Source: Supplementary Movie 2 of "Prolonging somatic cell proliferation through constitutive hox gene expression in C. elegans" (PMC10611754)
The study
The authors change the level of hox transcription factors, mainly LIN-39, in C. elegans somatic cells that normally divide in a fixed lineage, and follow cell division. The Pn.p cells are a row of ventral epidermal cells; six of them (P3.p to P8.p) are the vulval precursor cells (VPCs).

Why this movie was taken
To follow the Pn.p cells and their descendants in one living zhIs167[egl-17p>lin-39::gfp] larva, which carries extra lin-39 tagged with GFP under an egl-17 promoter. Top: VPC>mCherry, a nuclear marker for Pn.p cells and their descendants until they fuse with the epidermal syncytium hyp7. Middle: LIN-39::GFP from the transgene. Bottom: merge (mCherry magenta, GFP green). The larva is held in a microfluidic channel at 20 °C; this type of recording ran from late L1 to early L4. Stacks every 15 min; printed clock 00:00 to 36:00, read as h:min. No scale bar. Whether frames are projections is not stated.

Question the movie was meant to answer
When and where do marked cells divide or lose the marker, and how does the LIN-39::GFP signal change over time?

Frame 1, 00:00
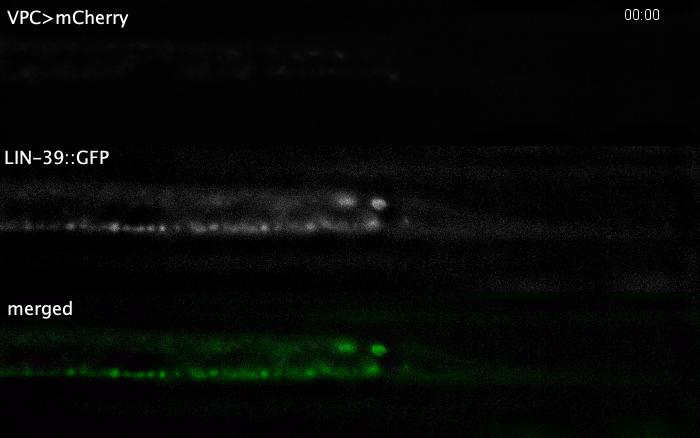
The system is the ventral epidermis of a C. elegans larva. Each Pn.p cell is the posterior daughter of a P cell that divided in L1. In wild type, the Hox protein LIN-39 keeps P3.p to P8.p out of hyp7 during L1, so they remain separate VPCs while the other Pn.p cells fuse. The VPCs then pause through L2 and divide in L3. LIN-3/EGF from the anchor cell, with Notch and Wnt signals, leads P5.p to P7.p through three rounds to make 22 vulval cells, whereas P4.p, P8.p and often P3.p divide once and their daughters fuse. LIN-39 also supports these divisions, so the experiment asks whether extra LIN-39 changes which cells divide, when, and how often.

At the start, the larva shows no clear row of VPC>mCherry nuclei, only faint specks, so the marker is probably not yet strongly expressed and Pn.p cells cannot be counted. GFP signal already lies in small, closely spaced spots along one side of the body, probably the ventral side, and in a few larger rounded bodies, probably nuclei, near the tapering end, probably the tail. Without mCherry overlap these cannot be assigned to VPCs: the small spots could be ventral cord neurons or autofluorescent granules. No division or fusion can be judged yet.

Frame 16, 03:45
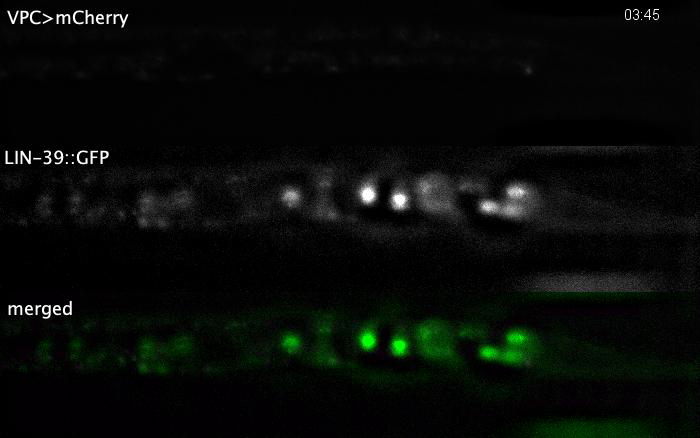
The Pn.p cells only begin to show VPC>mCherry at the end of this interval. From about 03:00 to 03:45 very weak spots appear along the ventral edge, at spacings that include two close pairs, but they are too faint to score division or fusion. LIN-39::GFP, meanwhile, seems prominent in a few compact bodies away from this edge. One is seen at about 02:00 to 02:30, and a closely spaced bright pair by 03:00, slightly further apart now. Division could produce this, but so could a second body coming into focus as the animal moves and rolls; without mCherry or visible mitosis I would not call it one.

The line of small GFP spots disappears at 01:00 to 01:15, returns dimmer along the same edge at about 01:30 to 02:00, then fades again. A loss that reverses in half an hour points to posture and focus rather than loss of protein. Diffuse, rounded bodies also appear near the tapering end. They could be pharyngeal bulbs, so my earlier guess that this is the tail is uncertain. The transgene may be active outside the VPCs, though autofluorescence may account for these bodies.

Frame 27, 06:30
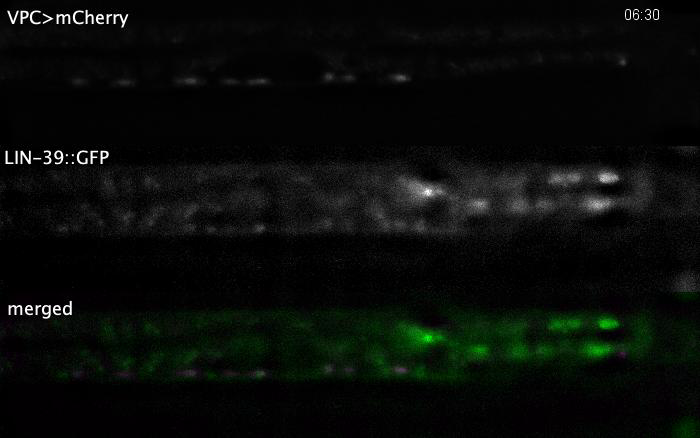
The Pn.p lineage becomes visible, and one cell at the end of the row then loses the marker. VPC>mCherry rises gradually from weak spots at 03:45 into a row along one body edge, which must be the ventral epidermis. Up to 06:00 the row has nine thin, elongated signals, consistent with flattened epidermal cells. The ninth, beyond the first cell on the side away from the tapering end, is nearly as bright as its neighbour at 06:00. At 06:30 its expected place is within view but empty, while the other eight keep brightening. Such a loss fits fusion with hyp7. In wild type P2.p fuses in L1 and P3.p often in L2, so it could be either.

Eight remaining cells still exceed the six VPCs. The fourth and fifth, and the sixth and seventh, form close pairs from the first frames in which they can be seen. Each pair may be sisters from a VPC that divided before the marker was readable, an early division that extra LIN-39 could cause; alternatively, unfused neighbours such as P9.p are included. No division is seen directly. The dark oval dorsal to the row is probably the gonad.

LIN-39::GFP remains weak in this row, with only faint spots on or beside some nuclei. An egl-17 reporter is already graded among the VPCs by mid-L2 in other work (PMC519001), so its promoter is probably only starting here. The brighter bodies elsewhere change shape and number from frame to frame. This weakens my reading of them as nuclei and of the earlier pair as a division; autofluorescence or refocusing is at least as likely.

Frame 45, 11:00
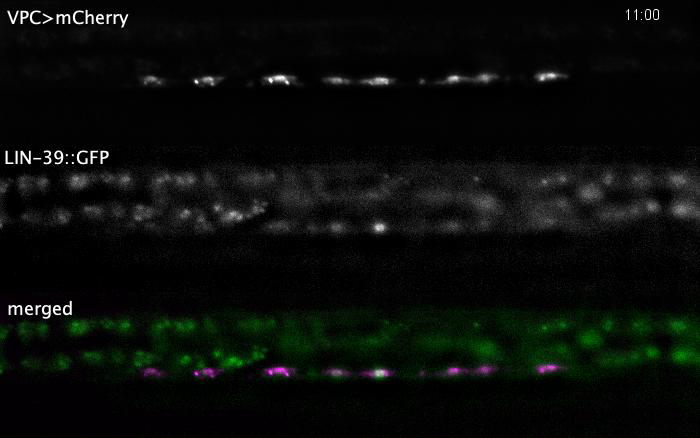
The Pn.p row stays undivided while at least one cell turns up the transgene. The same eight VPC>mCherry cells can be followed throughout, so I see no division or marker loss. Their marker brightens and the row lengthens by about a quarter. Each close pair spreads by about half, more than the row as a whole, as sister cells moving apart after an early division would do; the gap between the third and fourth cells widens as much, so this is suggestive only. A faint extra speck at 11:00 is too weak to count as a nucleus.

LIN-39::GFP builds up in the fifth cell counting from the gut-granule-rich end of the row, from a faint spot at 06:30 to the brightest nuclear signal by 11:00; the fourth is dimmer, and others barely rise. This cell lies below the granule-poor central region, probably the gonad. In wild type, anchor-cell LIN-3/EGF drives egl-17 most strongly in P6.p, so this is probably P6.p, or one of its daughters if it divided early, in L2 or early L3. I call it P6.p for short.

The other bodies now form two rows flanking a dark midline, so gut autofluorescence fits better than my earlier nuclei or pharyngeal bulbs.

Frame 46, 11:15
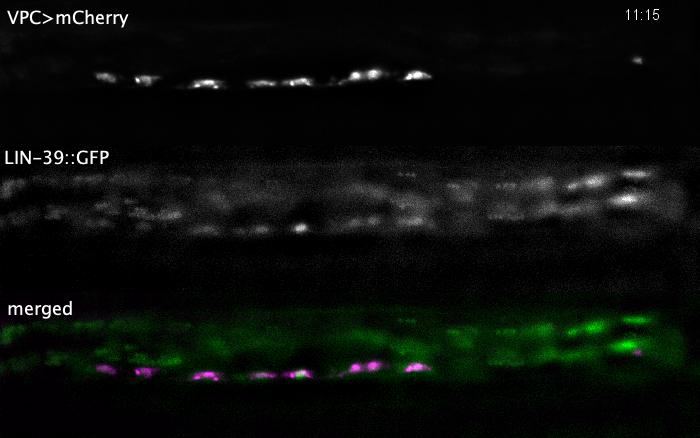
The Pn.p row stays undivided: the same eight VPC>mCherry nuclei keep their order, none loses the marker, and the faint speck beside the sixth is still too weak to count. The whole row shortens by about a fifth in 15 minutes, with most gaps shrinking, so body-wall muscle contraction or a shift in the channel is the likely cause. This corrects my last note: a similar lengthening need not have been growth.

LIN-39::GFP remains strongest in the fifth nucleus, the probable P6.p, so its transgene expression persists through the change in posture. Faint signal also overlaps several neighbours, but a rise that small could come from focus.

The movement brings one rounded body end into view, with bright GFP bodies beside a small mCherry spot. Two gut-like rows reach close to this end, so it is probably the tail. The spot lies far outside the row, and may be another marker-expressing cell, not a new VPC daughter.

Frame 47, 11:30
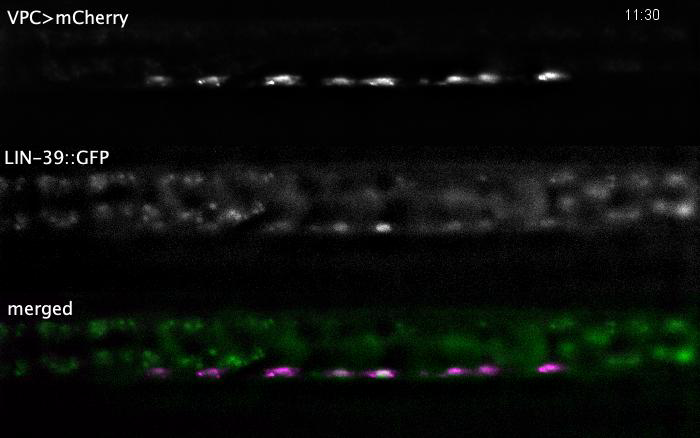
The Pn.p cells remain undivided, and the larva's body lengthens again. All eight VPC>mCherry cells keep their order and marker, while the row regains about a quarter of its length in 15 minutes and every gap widens. Such a quick reversal is too fast for growth and supports posture or muscle contraction as the cause of the previous shortening. The sixth and seventh nuclei show why spacing in single frames cannot reveal a division: they move apart, but both were already present. The faint speck between the fifth and sixth persists, but remains too weak to count as a nucleus.

LIN-39::GFP is still strongest in the fifth cell, the probable P6.p, and clearly weaker in the fourth. This fits graded egl-17 promoter activity, though focus could affect the difference. If the end seen earlier is the tail, two numberings fit. The row could be P2.p to P9.p, making the fifth P6.p. Or it could be P3.p to P8.p with two early-divided VPCs, making the fourth and fifth P6.p's daughters and the sixth and seventh P7.p's. I cannot decide between them here.

That end and its mCherry spot have slid out of view, so its absence is not evidence of fusion.

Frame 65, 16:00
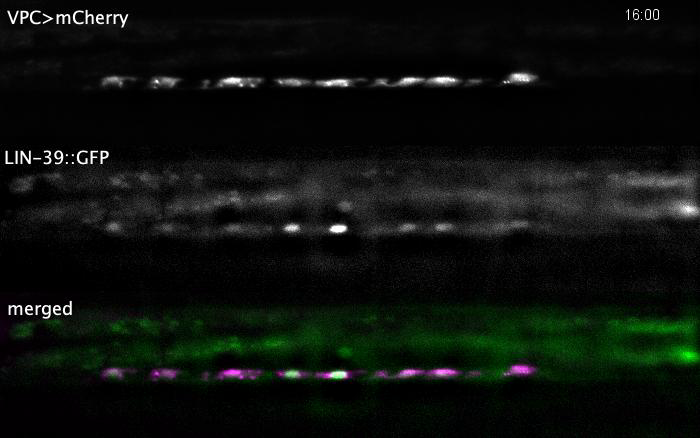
The Pn.p cells hold in their undivided state while the transgene is turned up unequally among them. The same eight VPC>mCherry signals keep their order, spacing and marker, so I see no division or fusion. LIN-39::GFP becomes intense in the fifth cell, the probable P6.p, and rises markedly in the fourth by about 13:15. By 13:15 to 14:45 the first, sixth, seventh and eighth cells also carry compact nuclear signal at similar moderate levels, whereas the second and third stay weakest. An egl-17 reporter in wild-type mid-L2 larvae is likewise highest in P6.p, intermediate in P5.p and P7.p and low in the others (PMC519001), so graded LIN-3/EGF explains the peak. The much stronger signal on one side of it, in the fourth cell, may reflect that this cell lies nearest the fifth, or that the two are sisters.

LIN-39::GFP fills one compact body within each longer mCherry streak, supporting one nucleus per cell. It also corrects my treating whole streaks as nuclei: some mCherry probably lies in cytoplasm. Faint specks between cells are therefore still not daughters.

A small GFP body without mCherry appears just dorsal to the fifth cell from 15:15. It may be the anchor cell, judging only by position; a sex myoblast, which occupies about this place in a companion LIN-39::GFP recording, or gut or gonad autofluorescence, remains possible.

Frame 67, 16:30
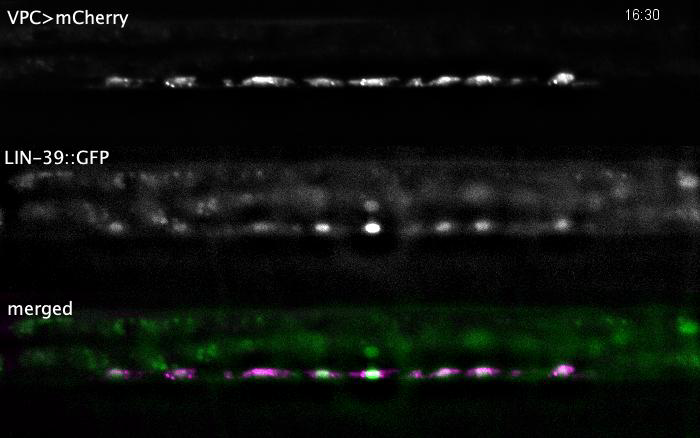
The Pn.p cells are still undivided: all eight keep their order and VPC>mCherry marker, and each contains at most one compact LIN-39::GFP body. The row lengthens by about a tenth in 30 minutes, again more plausibly through posture than growth.

LIN-39::GFP stands out again as a compact nuclear body in the eighth cell, about as bright as in the sixth and seventh. It had been that bright earlier and was only smeared at 16:00, when gut granules were also streaked, so the larva was probably moving and this is regained sharpness rather than new expression. The fifth cell, probably P6.p, remains brightest. Its nucleus looks slightly rounder, which could precede mitosis but could also reflect focus.

The small GFP body dorsal to the fifth cell persists and travels with it while gut granules rearrange. This favours a nearby cell, possibly the anchor cell, over a passing granule, although its identity remains unproven.

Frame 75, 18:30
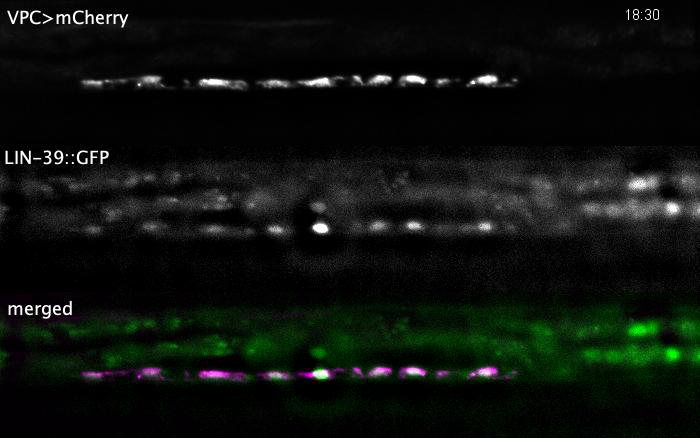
The Pn.p cells remain undivided as the transgene stays most active in the fifth cell, the probable P6.p. The same eight VPC>mCherry cells keep their order and marker, so I see neither division nor fusion. LIN-39::GFP still forms one intense nuclear body in the fifth cell. Its nucleus looks somewhat fuller, and the mCherry domain bulges at one end. This could be nuclear growth before mitosis, but one frame cannot separate that from a change in focus.

The fourth cell's LIN-39::GFP falls step by step by about a quarter from 16:30, while the seventh brightens by about a fifth and now outshines it; the sixth is little changed. In wild type an egl-17 reporter gives only a transient pulse in P6.p's neighbours, where LIN-12/Notch signaling shuts down the EGF response (PMC6316802). The fourth cell's fall fits the start of that restriction, though refocusing or the dark processing halo around the fifth could contribute.

The row shortens by about a tenth, while brighter gut-like granules slide into view, so posture and shifting probably cause both. The small GFP body dorsal to the fifth cell still travels with it, again favouring a neighbouring cell.

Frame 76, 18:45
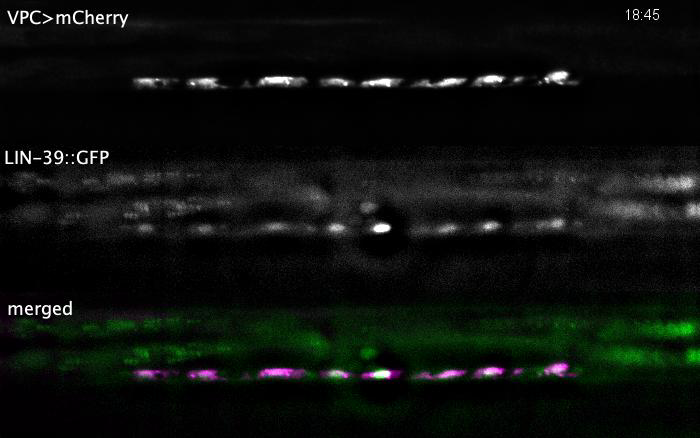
The Pn.p cells remain undivided, and the larva mainly slides along its channel. All eight VPC>mCherry cells shift together in the same order, none loses the marker, and row length changes by only a few percent. Each cell still has at most one main LIN-39::GFP body, with the fifth, probably P6.p, clearly brightest, so the egl-17 promoter remains most active there.

The fifth nucleus, fuller at 18:30, now looks flatter and longer. This weakens my suggestion of nuclear growth before mitosis, although movement smear, also suggested by streaked gut signal and the drawn-out eighth nucleus, could contribute. The fourth cell is slightly brighter than at 18:30 but still well below its level at 16:30 and below the seventh. A single frame of small recovery neither confirms nor removes the case for narrowing of egl-17 activity around P6.p.

The small GFP body dorsal to the fifth cell lags slightly behind it. It is therefore not rigidly attached; a gonadal cell such as the anchor cell could shift this way against the epidermis, but so could gut material.

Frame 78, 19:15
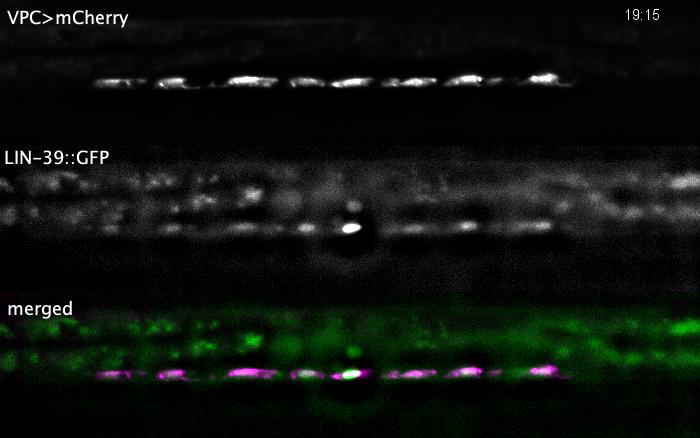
The Pn.p cells stay undivided, and the probable P6.p keeps the strongest LIN-39::GFP. All eight VPC>mCherry cells hold their order and marker, and the fifth still has a single intense nuclear body. That body is slightly tilted now, with no second body or mitotic figure, so I read this as posture rather than division. The fourth cell is down again, and the sixth drops by about a sixth below the level it has held since 16:30, while the seventh stays bright. Both cells flanking the fifth are thus lower, as Notch-driven restriction of egl-17 would predict, although two frames of lower signal could still be focus. The row lengthens by 19:00 and then partly shortens, as expected of body movement.

The small GFP body shifts from beside the fifth cell's midpoint to almost directly dorsal to it, so it does slide relative to the epidermis. An anchor cell in the gonad could do this before it attaches firmly. However, a similar rounded body without mCherry now appears near the eighth cell, and a larger diffuse one lies dorsal to the row between the third and fourth. These probably belong to gut or gonad, and they weaken the anchor-cell identification.

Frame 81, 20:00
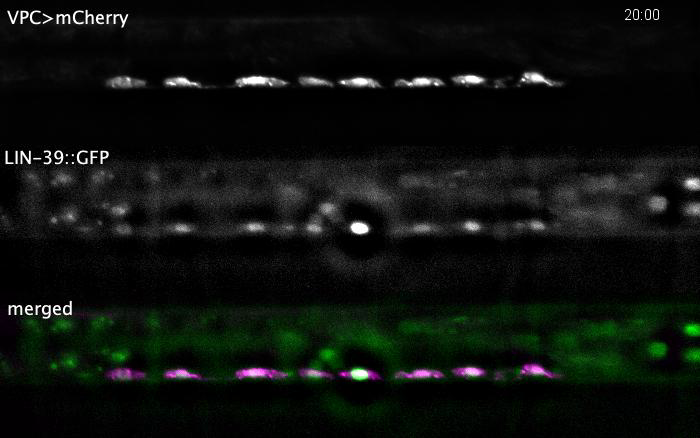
The Pn.p cells are still undivided: all eight keep their order and VPC>mCherry marker, and each has at most one main LIN-39::GFP body. The fifth, probably P6.p, remains by far the strongest. Its nucleus looks rounder and several mCherry domains look more domed, which fits swelling before mitosis, but the row is also slightly shorter and similar rounding has reversed before.

LIN-39::GFP now differs between the fifth cell's two neighbours and the rest. The fourth is about a third below its level at 16:30 and the sixth falls to about two thirds of it at 19:30 to 19:45, partly recovering at 20:00. The second and third brighten and the seventh stays high. The fourth borders the dark halo around the fifth, probably a processing effect, but the sixth lies well outside it. Falling egl-17 activity in P6.p's neighbours, as lateral Notch signaling causes in wild type, is therefore a reasonable explanation.

The internal organs slide against the epidermis, mostly after 19:45. Gut-like granules move far past the first cells, and three rounded GFP bodies without mCherry appear beyond the eighth, probably also gut. The small body dorsal to the fifth cell slips to between it and the fourth, travelling less than the granules. A gonadal cell could do this, but if it is the anchor cell, it is not yet fixed over P6.p.

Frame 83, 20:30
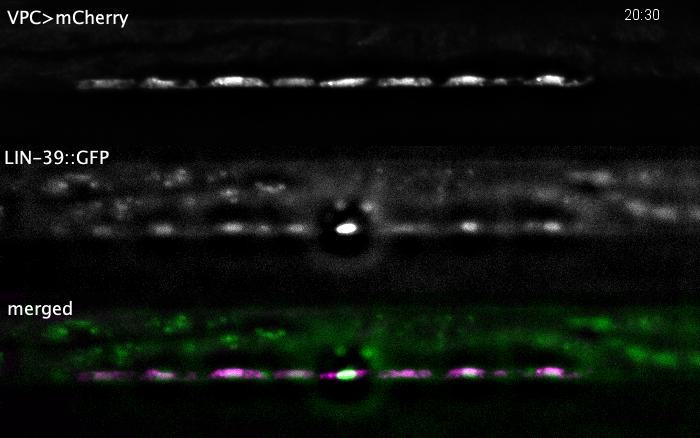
The Pn.p cells remain undivided while the larva stretches: all eight keep their order and VPC>mCherry marker, and the row lengthens by about an eighth. Their domed mCherry domains flatten again as this happens, so the rounding at 20:00 was probably postural and no longer supports swelling before mitosis. The fifth cell, probably P6.p, still has one intense, slightly elongated LIN-39::GFP body, so its transgene expression continues without a visible mitotic figure.

The sixth cell's LIN-39::GFP fades to a faint streak, less than half its level at 16:30, although its VPC>mCherry stays bright. The fourth stays low too, while the third, seventh and eighth remain distinct. Since the drop is confined to the fifth cell's two neighbours, loss of egl-17 activity under Notch signaling is more likely than a general change of focus. A small GFP spot at the edge of the third cell's mCherry domain is not a daughter; it could be a ventral cord neuron or a granule.

The body dorsal to P6.p cannot be followed through 20:15, and two such bodies now flank that cell dorsally. My tracking of one possible anchor cell is therefore unreliable; gonadal cells, a sex myoblast or gut granules all fit.

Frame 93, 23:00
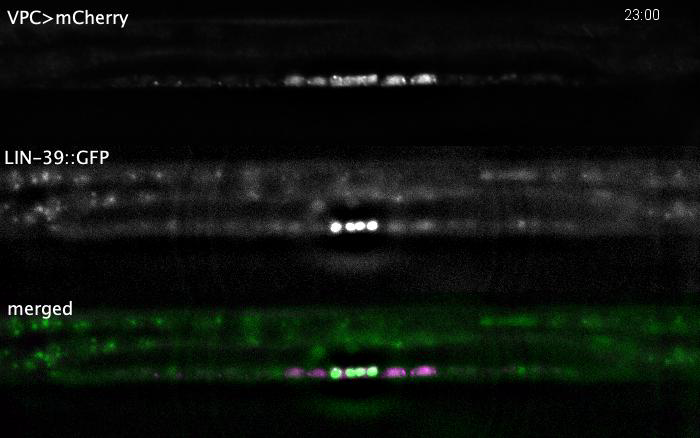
The Pn.p cells now divide, and most of their daughters then lose the marker. By 21:15 the first, second, seventh and eighth cells each hold two nuclei while the fifth is single and rounded. By 21:30 the third, fifth and sixth have split; the fourth, domed at 21:30, is the last and shows two nuclei by 22:00. All eight cells have then divided once. Marker loss overlaps with this: the outermost daughters are already fading at 22:00, and by 22:15 the daughters of the first three and last two cells have lost nearly all VPC>mCherry, probably by fusing with hyp7, where it dilutes. Faint GFP spots persist there, so their nuclei probably remain.

Only daughters of the fourth to sixth cells keep the marker, the same three set apart earlier by strong or transient LIN-39::GFP. Three adjacent vulval cells centred on the fifth is the normal pattern for P5.p to P7.p. If the row is P2.p to P9.p, the outermost two escaped L1 fusion. If instead the close pairs are early-divided P6.p and P7.p, the vulva comes from two P6.p daughters and one P7.p daughter, so the pattern is set by position relative to the signal rather than by lineage. The divisions alone do not decide.

P6.p's daughters divide again, one at about 22:45, giving four intense LIN-39::GFP nuclei by 23:00. Its neighbours each still have two daughters, with weak GFP, so egl-17 promoter activity is concentrated in the P6.p lineage.

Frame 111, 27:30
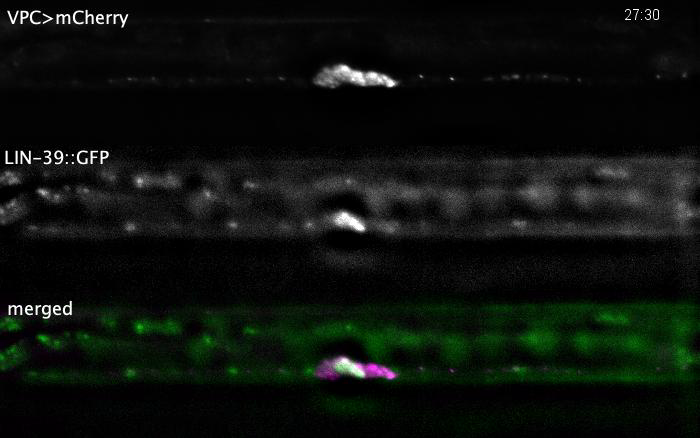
The vulval cells move from proliferation to morphogenesis. By 23:30 the daughters of both neighbouring cells have divided too, giving twelve marked nuclei in a row, about half an hour after P6.p's daughters. From about 24:00 P6.p's descendants arch dorsally and their neighbours close in. The group shortens slowly at first, then fastest after 26:00, ending at about half its 23:00 length as a mound peaking over the P6.p lineage. A posture change would not fold only these cells, so this is probably vulval invagination. In wild type, outer cells migrate toward the midline and push the inner ones dorsally.

The third round of division is partly visible. At 24:30 the hindmost of the four LIN-39::GFP nuclei appears as two smaller bodies, probably caught dividing. By 25:30 to 26:00 at least five compact nuclei lie on each flank of the P6.p group, where there were four. Overlap prevents a final count, and left-right divisions would not lengthen the row.

LIN-39::GFP stays intense only in the P6.p descendants, but their brightest area shrinks by about a third between 23:30 and 27:30, through overlap, refocusing or less protein; a much weaker look at 26:45 comes with motion smear. The outer Pn.p daughters do not regain VPC>mCherry, so I see no further division there, as expected after fusion.

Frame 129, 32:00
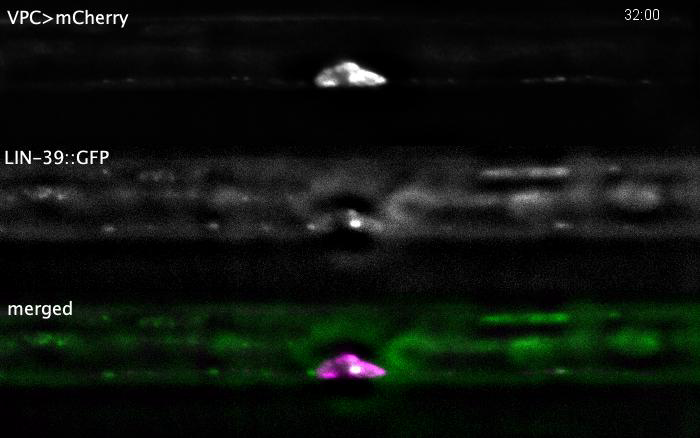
The vulva now completes a compact fold while the LIN-39::GFP of its central lineage dims. The VPC>mCherry group shortens by about a sixth, mostly by 29:00, then barely changes in length while its peak becomes slightly taller. That fits inner cells being held dorsally as their neighbours close in. Darker gaps appear within the mound, possibly an early lumen or simply spaces between nuclei. No marked cells leave the group, and I can resolve no new division.

LIN-39::GFP in the P6.p descendants gathers into an upright column by 28:15 to 29:00, as expected if those cells stack during folding. Its bright area drops by about a quarter by 28:15, holds until 30:30, then mostly shrinks to one ventral spot with a fainter one toward the apex. In wild type, egl-17 falls in P6.p descendants around L4 and later appears in some P5.p and P7.p descendants, so promoter shutdown with protein turnover is possible, but brightness also jumps between single frames, so overlap and focus may explain much of the late drop.

A diffuse GFP hook beside the mound from 31:15 lacks mCherry, and is probably gut or gonad bending around it.

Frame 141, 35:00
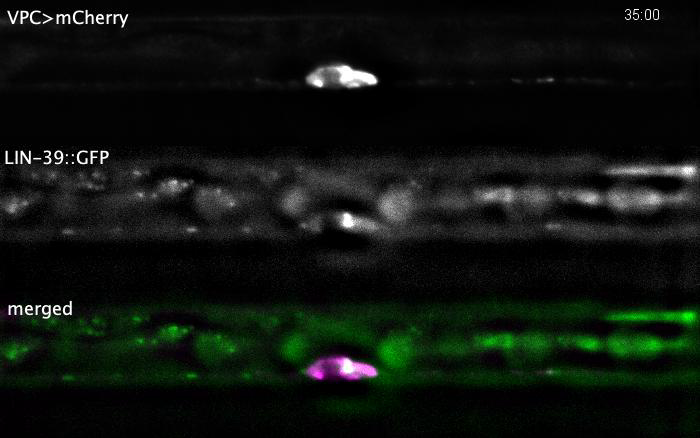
The vulval lineage has stopped dividing as far as I can resolve, and its fold is only being subtly reshaped. The VPC>mCherry group stays within a few percent of its 32:00 length by the end, with no marked cell leaving and no new division resolved. Its peak becomes lower and broader, and a dark central gap is clearer by 34:00 to 35:00. In wild-type L4 larvae, stacked vulval rings open around a lumen, so this may be the start of one, but a slight roll could also expose it.

LIN-39::GFP still marks mainly one bright body near the middle of the fold, which broadens and merges with a weaker streak by 35:00. From 32:30 its brightness returns to near the level before 31:00, so the dimming I saw at 31:00 to 32:00 was largely focus or movement, and the protein is still present rather than being cleared.

Ventral GFP spots on one side spread by about a sixth relative to the fold, which keeps its length, as expected if the body stretches around a compact organ. The earlier GFP hook becomes a rounded body, matched by another across the fold; both are probably gut. A long dorsal GFP streak slides back and forth, fitting internal tissue movement rather than growth.

